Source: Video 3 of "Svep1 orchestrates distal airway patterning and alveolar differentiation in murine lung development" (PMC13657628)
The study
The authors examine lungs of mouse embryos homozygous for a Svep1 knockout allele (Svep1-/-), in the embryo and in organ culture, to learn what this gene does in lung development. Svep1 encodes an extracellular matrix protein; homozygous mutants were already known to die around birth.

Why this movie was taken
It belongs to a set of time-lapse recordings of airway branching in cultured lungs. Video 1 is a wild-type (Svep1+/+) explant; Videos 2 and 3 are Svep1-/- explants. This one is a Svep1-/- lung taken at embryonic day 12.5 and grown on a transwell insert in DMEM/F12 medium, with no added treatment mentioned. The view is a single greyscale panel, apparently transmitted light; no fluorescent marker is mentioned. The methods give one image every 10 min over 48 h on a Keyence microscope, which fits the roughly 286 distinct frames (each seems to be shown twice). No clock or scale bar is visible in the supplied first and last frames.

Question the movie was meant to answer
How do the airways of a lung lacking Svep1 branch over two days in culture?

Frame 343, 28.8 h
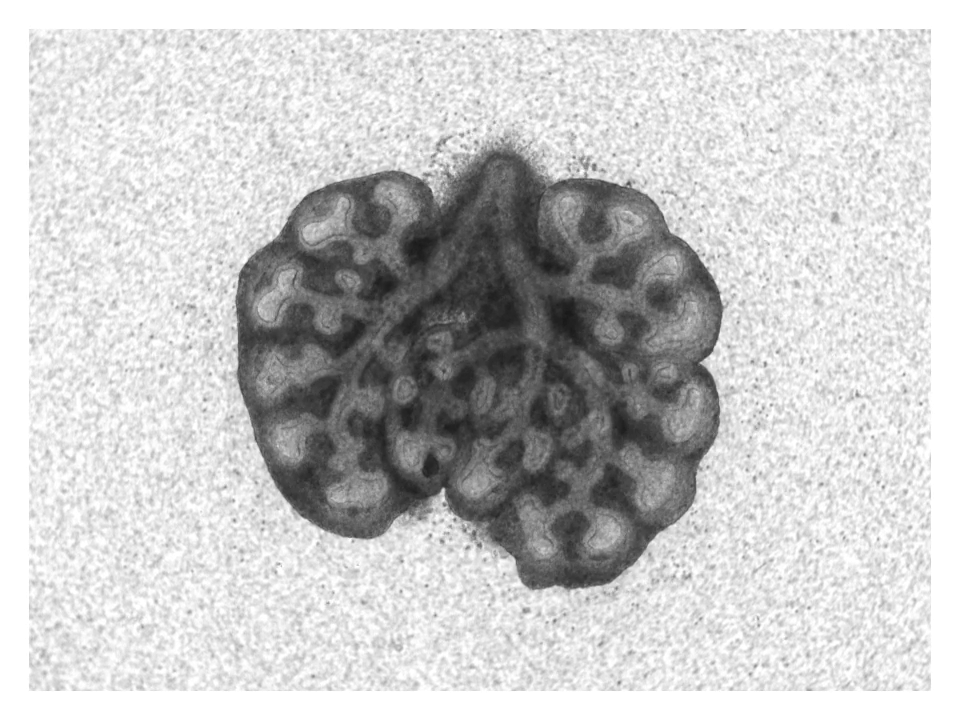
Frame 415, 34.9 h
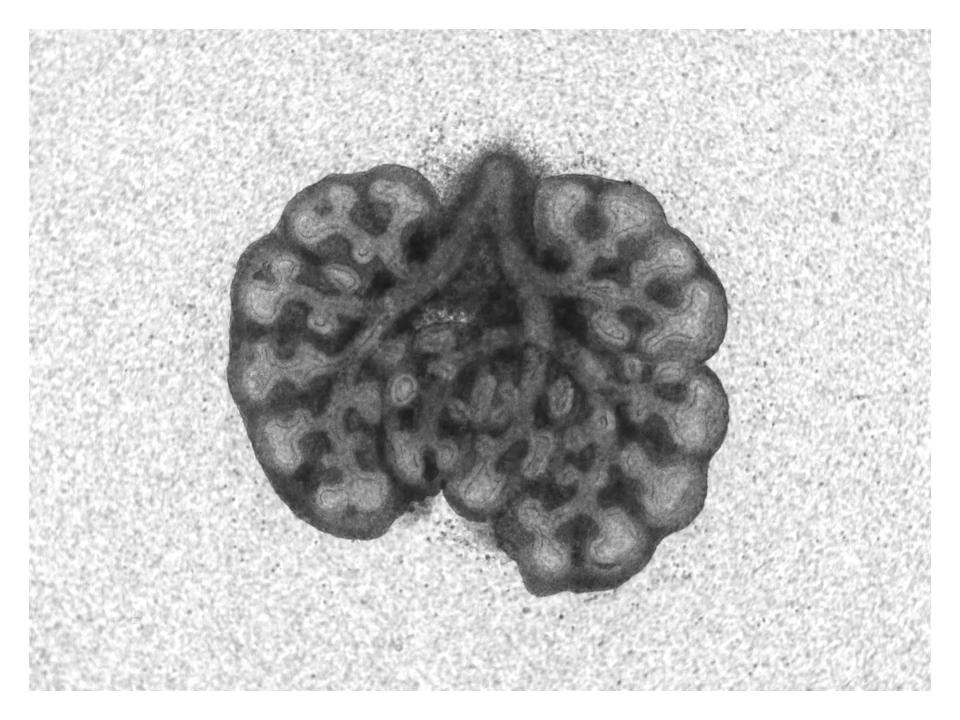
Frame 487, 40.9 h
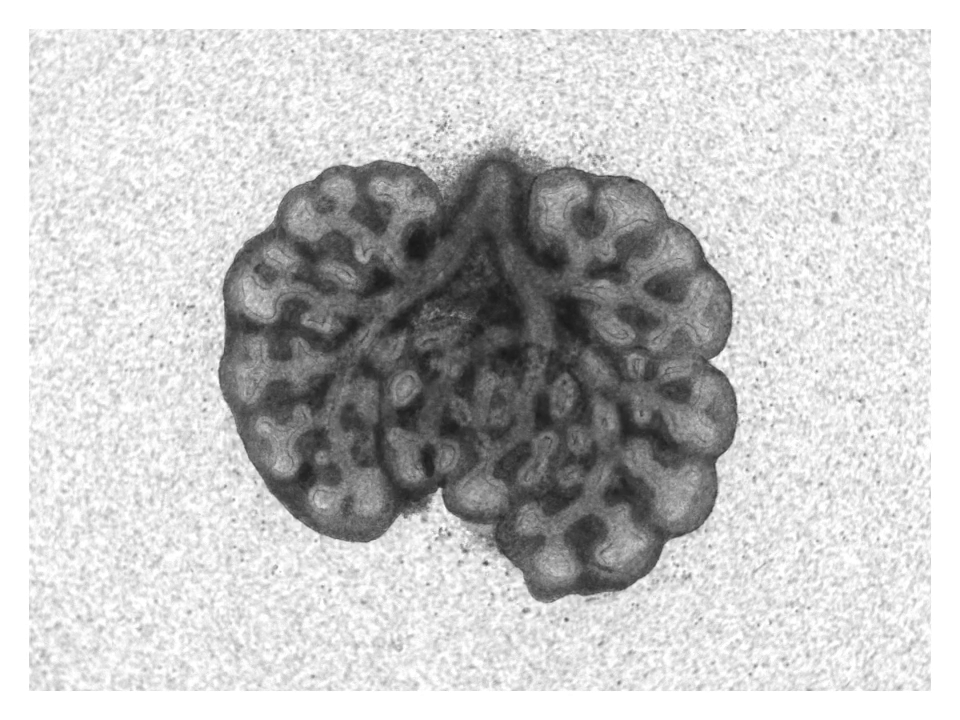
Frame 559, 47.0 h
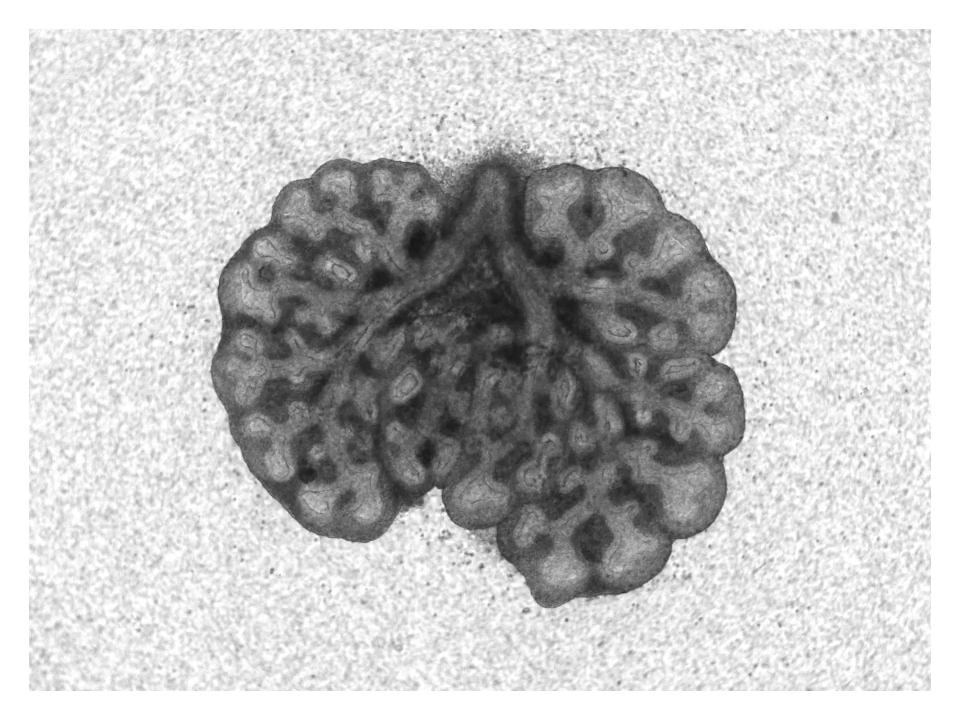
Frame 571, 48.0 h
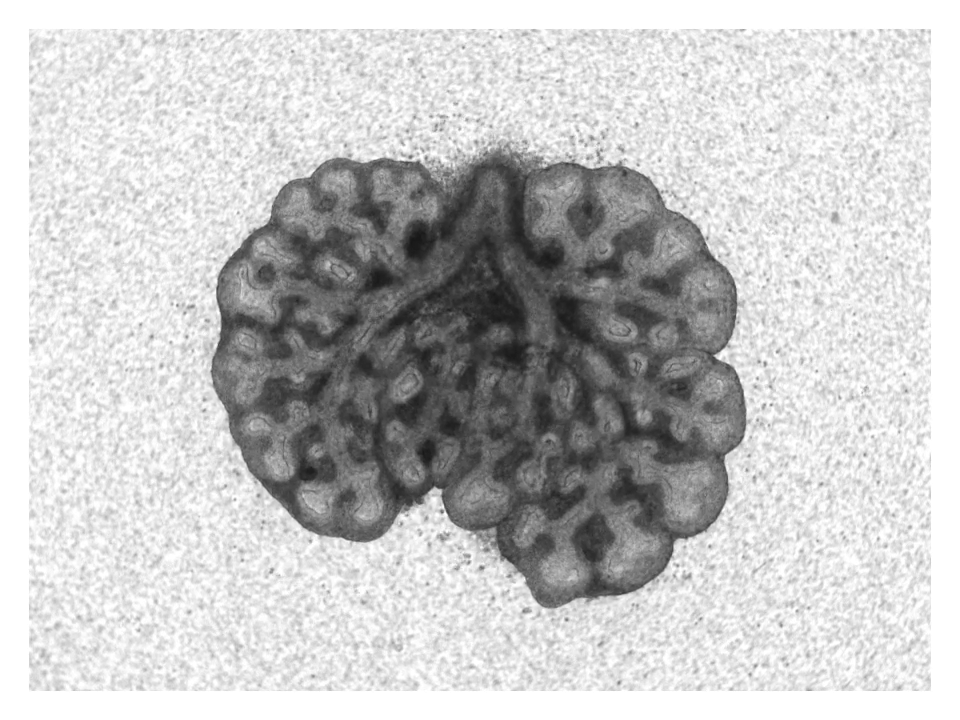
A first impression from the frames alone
A broad tip makes three daughters, with the middle one appearing after the two corners. Seen: this tip is a two-ended bar at about 35 h, shows a middle swelling at about 39 to 41 h, and carries three rounded lobes with two dense mesenchymal clefts by 46.6 to 47 h. Established: tips at this stage mostly divide in two. Inference: the delay of the middle prong separates two mechanisms. A wide front could hold three growth centres from the start, or a bifurcation could be followed at once by a bud in the cleft or on one daughter. The second would mean Svep1 loss shortens the interval between branching events and does not change daughter number per event. Trifurcation is already the suspected mutant feature; the order of appearance is the new part.

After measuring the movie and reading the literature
One airway tip ends with three lobes
In one cultured lung from a mouse lacking Svep1, a broad airway tip became three lobes between about 38 and 47 hours, but whether the middle lobe came last, and whether the missing gene matters, cannot be settled from these movies.

The tests that would decide the interpretation could not be made: no reliable count of splits per genotype (a check failed), no 3D view, no marker, and no source figure image. What follows concerns one tip.

In this Svep1-/- explant, the inner tip of the most cranial left-lobe branch is a wide two-ended bar at 32-36 h. A dent appears on the tracheal side at about 38-39 h, a middle lobe stands out by about 40 h, and three lobes with two clefts remain from about 43 h. This end state persists over many independent 10-min frames.

The order is less secure than the picture suggests. By eye, the medial dent precedes the lateral notch. Half-maximum times at 22 px agree (39.1 and 43.1 h), but at 28 px they reverse (40.4 and 37.7 h), and two of four onset tests fail. A straight-line kymograph gives both clefts half of their own final strength near 40 h. The shallowest profile has a middle peak before any lasting medial-corner peak, against 'middle after both corners'. The firm result is a medial cleft that becomes much deeper, and three lobes. I favour two quick splits of a broad tip (about 45%) over one three-way split (about 30%), overlap (about 15%) or a bud (about 10%).

Nothing ties this to Svep1. The outer sibling tip looks like an ordinary two-way split. In the other mutant movie, the one tip followed splits serially, with splits seven or more hours after the first fork and no trifurcation; this speaks against a generally shortened interval. In wild-type Video 4, the positional counterpart makes no third lobe, but another tip makes a strong cleft from 33-35 h and a second dip at 40-43 h that then weakens. It may be a lumen fold, or a wild-type example of the same thing. The Video 1 counterpart bifurcates. So 0 of 3 other movies repeat it clearly, and 1 of 3 does ambiguously.

The paper already reports more trifurcations in mutants (10% versus 4% of branches) and in explants; the passages read give no order or interval. Blanc and colleagues described wild-type trifurcation from a 'large belly' as a variant of a site that otherwise bifurcates or bears a side branch. The remaining novelty is a live view of one such event. A shortened interval between splits is a hypothesis for blinded counts across several lungs, and is not shown here.

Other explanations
(a) One trifurcation of a wide front, with clefts becoming visible together or at depth-dependent times: about 30%. For: three peaks at 22 px from 32 h, an early middle peak at 16 px, and no lag by relative prominence. Against: by eye the medial dent precedes the lateral notch, and arc peaks depend on geometry.
(b) Overlap with another branch, tilt or focus change: about 15%. For: one transmitted-light projection. Against: lobes and clefts are continuous over many real frames and the mesothelium stays sharp.
(c) A bud on the lateral daughter or in the cleft: about 10%. The middle lobe is contiguous with the lateral part when it appears, so a cleft-floor bud is disfavoured, but a bud on that daughter is hard to tell from a split.
Independently of these, ordinary variation not due to Svep1 is not excluded: wild-type trifurcations are reported and one wild-type tip gives an ambiguous match.

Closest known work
PMC3402475 (Blanc et al. 2012), opened by passages: nearest. Wild-type right cranial lobe, E11.25-E13.5: a planar trifurcation from a 'large belly' where littermates bifurcate or carry an optional side branch; 3-D trifurcations in about 10-20%. Same: a swollen wide tip with three daughters, and interchangeability of trifurcation, bifurcation and side branch. Differs: staged reconstructions, wild type, no cleft timing within one live tip. Left as new: only a live sequence in one Svep1-/- tip, whose order is not robust.
PMC13657628 (source), opened: raised trifurcation frequency; order not found in passages read.
PMC3219680 (Cer1, kidney), opened by passages: time-lapse scoring of bifid, trifid and lateral branches, trifid also in wild type (29% at 24 h, 17% at 48 h). Different organ.
PMC3787747, PMC3280966, PMC5380321: search hits only, not opened.

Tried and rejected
Needed tests not done or failed: (1) blinded split counts and intervals per genotype; the unrolled-margin kymograph failed in Video 4 after about 20 h and mixes neighbouring tips. (2) Frame-by-frame front curvature and tip width at each prong; replaced by fixed-arc and fixed-line profiles, which disagree on order. (3) Matched wild-type tip width; Video 4 readings were unstable along a fixed line (56 px, then about 39 px). (4) 3D or Fgf10, SOX9 and smooth-muscle imaging; not available. (5) Viewing Figure 3g; not supplied.
The Video 1 caudal tip with side bulges was set aside as late lateral budding, by eye. The Video 4 second dip was not accepted as a proven cleft, though its prominence (12-37) is not smaller than that of the mutant lateral cleft (11-21 from 39.9 h); the movies differ in contrast. Searches in checks gave no direct report of the sequence.

